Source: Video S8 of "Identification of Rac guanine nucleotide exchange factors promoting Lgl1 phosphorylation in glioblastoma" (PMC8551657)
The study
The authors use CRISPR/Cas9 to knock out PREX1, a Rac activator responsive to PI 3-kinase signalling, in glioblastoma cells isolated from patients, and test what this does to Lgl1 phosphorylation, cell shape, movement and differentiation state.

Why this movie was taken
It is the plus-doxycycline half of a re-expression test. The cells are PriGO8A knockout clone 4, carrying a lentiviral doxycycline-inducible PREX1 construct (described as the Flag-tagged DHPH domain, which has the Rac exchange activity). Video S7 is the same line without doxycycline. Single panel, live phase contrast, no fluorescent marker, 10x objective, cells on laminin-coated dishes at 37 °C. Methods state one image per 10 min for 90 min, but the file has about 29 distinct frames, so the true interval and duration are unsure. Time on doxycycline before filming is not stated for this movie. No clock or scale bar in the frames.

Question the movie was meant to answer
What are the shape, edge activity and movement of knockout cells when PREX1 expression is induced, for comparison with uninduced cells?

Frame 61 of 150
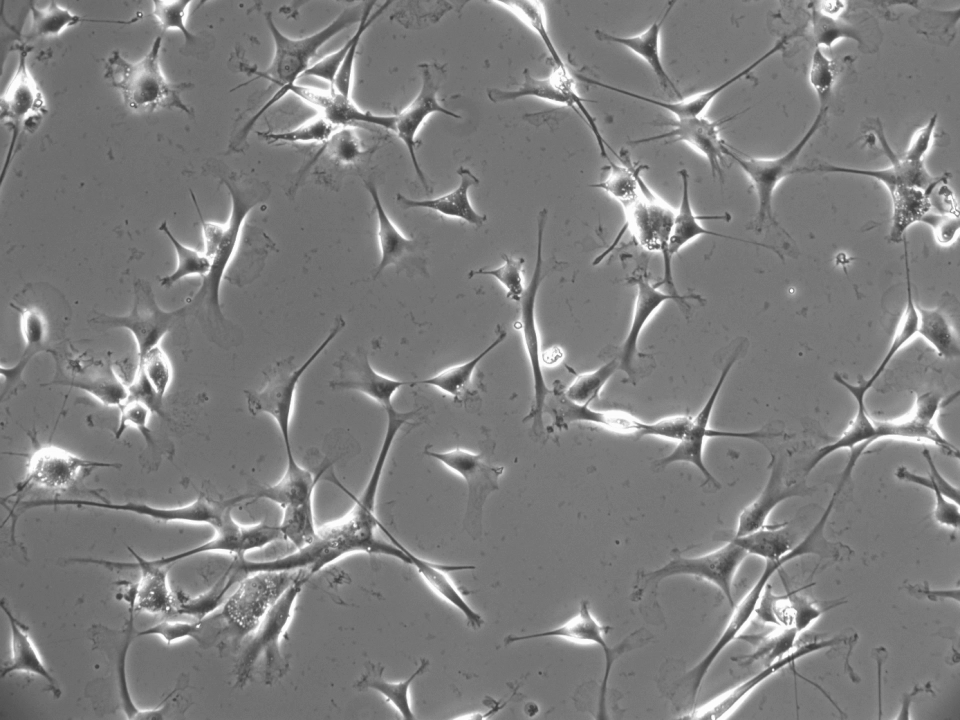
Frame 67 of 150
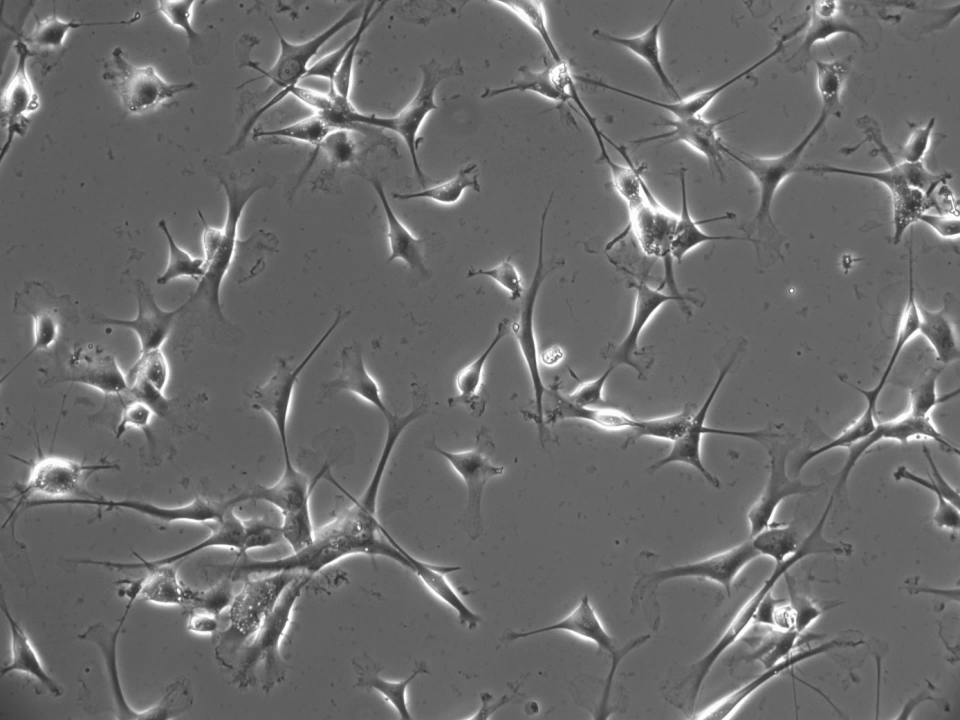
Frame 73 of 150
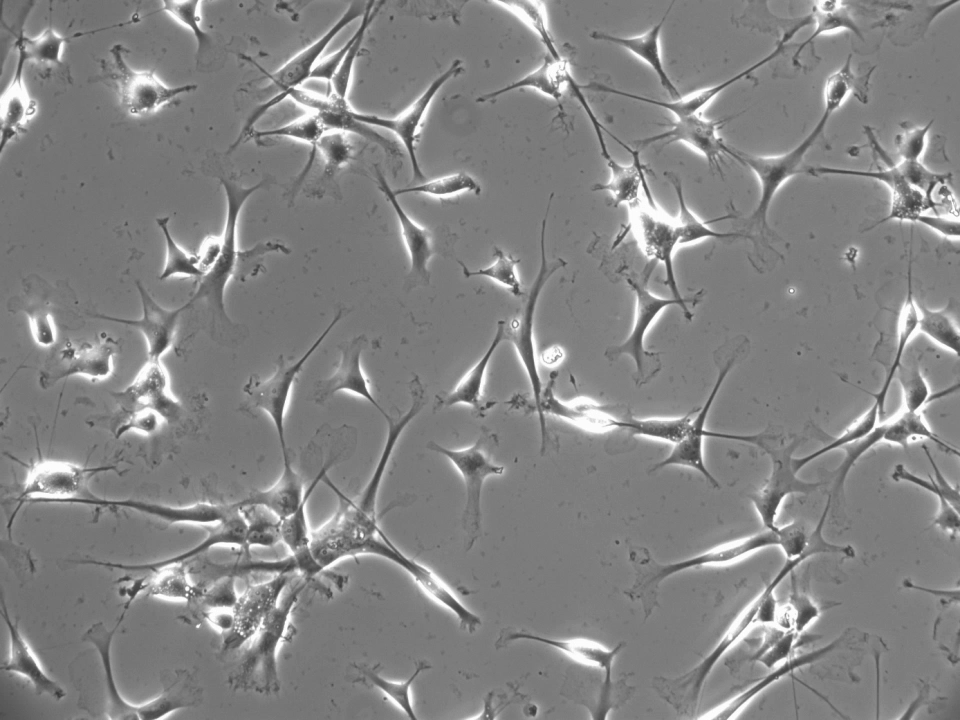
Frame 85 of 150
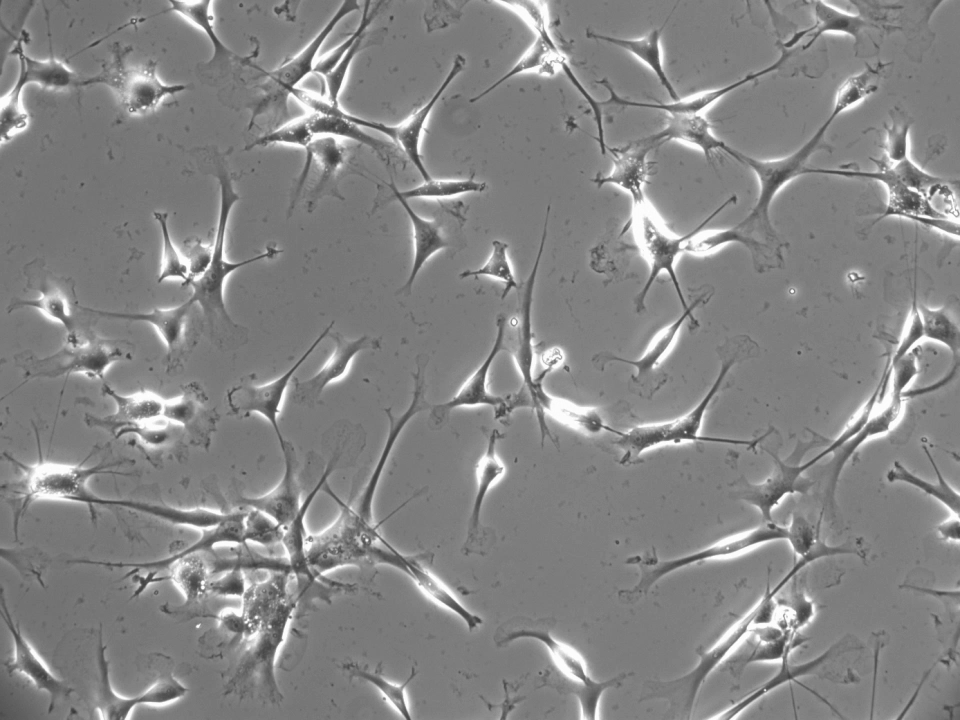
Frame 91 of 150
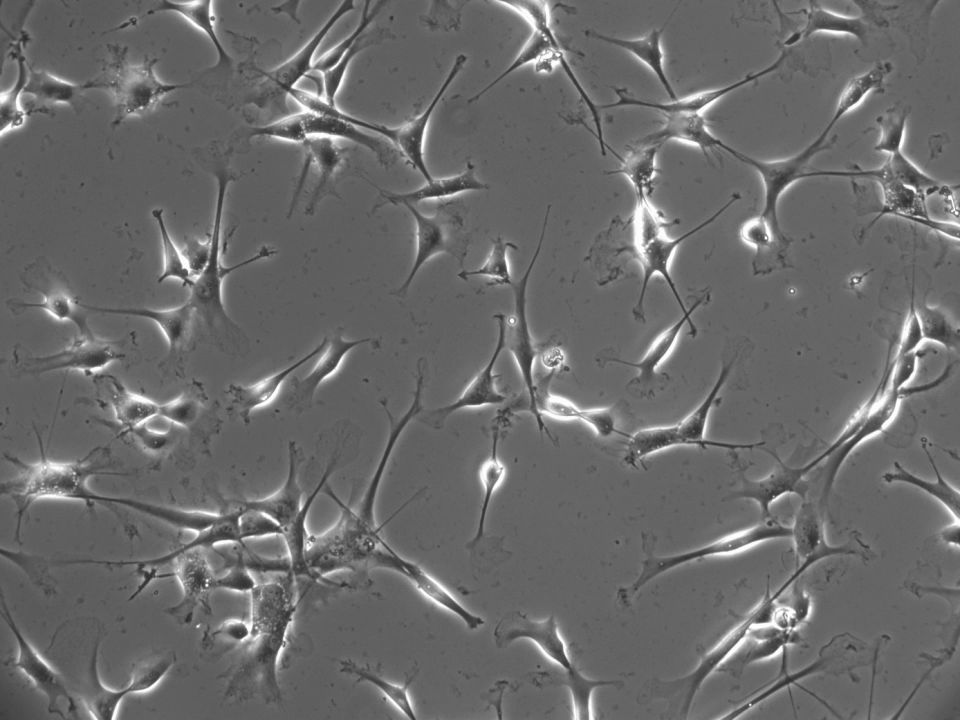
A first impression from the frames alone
A hair-thin, straight thread links two cells for a long time, and a thicker process later takes nearly the same route. Seen: a very thin, straight line spans the gap between the ragged cell and the spiky cell in most images from about frame 61 to frame 120, while both cells change shape repeatedly. At frame 127 the granular triangular cell has a thick process reaching the spiky cell along almost the same line. A thin straight line still seems to lie beside that process at frame 139. A similar faint line is suggested at the same place in the earliest images, but I cannot show it is continuous with the later one. Known: glioblastoma cells form tunnelling nanotubes and tumour microtubes, and they also leave retraction fibres. Inference: a thread that outlasts most fans here may be a membrane tether or fibre that guides a later process. The notes mention only a late remnant of it.

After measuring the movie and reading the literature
A loose hair-thin tether beside a tumour cell
A hair-thin straight thread reaching from a stationary glioblastoma cell lasts for at least twelve images while swinging free of the surface, and a later cell process overlaps part of it, but only one of four process-thread contacts did so, so guidance by the thread is not shown.

What the guidance claim needs, cutting the thread or many contacts, is missing, and the counts available go against it. I followed four contacts between a process and such a thread, two here and two in the uninduced movie S7. Only one shows an advancing process lying along the thread. In this movie the ragged cell's process simply crosses it. In S7 one process crosses repeatedly without turning, and another's tip stays put although the thread lies against it. Four contacts, chosen by eye, cannot give a rate.

The thread itself is real. The file has 25 different images, and a straight hair-thin line rises from the spiky stationary cell in all twelve from frame 55 to 121, well above matched offset lines. A kinked fibre in nearly the same place is visible from frame 1. I infer it is the same strand, but fine structures cross there at frames 37-49.

The strand swings past a substrate speck that stays still and carries a bead with it. That excludes a scratch, field drift or a fibre glued down along its length. It does not measure height. Its upper end is not clearly a second cell: in frames 61 and 67 it crosses the ragged cell's process and goes on to a debris cluster. Later the end is hidden, and the extrapolated line fits the cluster less well.

At frame 121 a branch of the granular cell meets the strand, whose lower part has just shifted about 12 px. At 127 a thick process follows that line within 2 px for about 30 px, departing above and below, with a weak point that may mark two processes meeting, since the spiky cell also had a fan at the thread's base. At 139 the thick process bows about 20 px away while a thin line stays straight. That line may be the old strand or a fresh retraction fibre. Chance contact is the better explanation.

PREX1 induction is not needed for such strands: one was measured in parental cells (S1) and one in uninduced cells (S7), the latter gone in the last image. Their frequency was not compared, and S2 and S12 were only viewed. The source passages read and Figs 4 and 5 do not mention or mark tethers. Free strands crossing cells are described as nanotubes, U87 glioblastoma nanotubes form as cells part, and glioblastoma cells travelling on thicker microtubes are published. What is left is one partial overlap, of low interest. Membrane identity, mechanism and guidance remain untested.

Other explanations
(1) The thread guides the later process: about 0.1. For: contact at frame 121, overlap within 2 px for about 30 px at 127. Against: of 4 process-thread contacts followed (2 in this movie, 2 in S7) only 1 shows any overlap made by an advancing process; the thread itself moved about 12 px; the process is about 20 px off by frame 139.

(2) Chance contact as the granular cell moved in and bridged the short gap: about 0.5. Not excluded by anything seen.

(3) Two processes meeting, the spiky cell's upward fan supplying the lower part: about 0.4. For: a fan at the thread base in frames 115-121 and the weak point at y=438 in frame 127. Overlaps with (2).

(4) The thin line at 133-145 is a new retraction fibre of the frame 127 process: about 0.5; the old thread is masked at 127.

(5) Scratch: excluded by movement past the speck. Inert stray fibre: about 0.05-0.1; no stain tests it.

(6) True tunnelling nanotube: untested, and the debris end speaks against it for part of the time.

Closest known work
PMC9030013 (opened, passages), nearest for the strand: nanotubes recognised by not adhering to the substrate and passing over adherent cells, formed as cells part, then thinning and breaking. Same: thin straight strand, free along its length, crossing a cell. Differs: mesothelioma cells; here one end is on debris for part of the time and nothing is stained.

PMC12916726 (opened, passages), nearest for guidance: patient-derived glioblastoma cells migrate along microtubes, faster and straighter than free cells. Differs: thick microtubes between neurospheres and whole cells in more than fifty tracks, against one hair-thin thread and one process.

PMC7226329 (opened, passages): review; nanotubes do not touch the substrate, last minutes to hours.

PMC7509401 (opened, passages): U87 glioblastoma nanotubes seen forming by cells parting.

PMC10598779, PMC8282675, PMC11473597: not opened, abstracts only.

Left as new: only a single partial overlap of a process with such a strand.

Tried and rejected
Drift by patch correlation failed because cells cross the patches; replaced by two fixed specks. The straight-line fit failed on the kinked fibre in frames 1 and 7. Debris cluster as lasting anchor: early fit only, misses up to 7.5 px later. Automatic row-by-row process width picked up neighbouring structures; replaced by a continuity trace. Guidance as a general rule: 1 of 4 contacts. Dependence on PREX1 induction rejected for presence of threads; frequency was not counted. Could not be run on these files: cutting the thread, membrane or actin stain, z-stack, dye transfer.

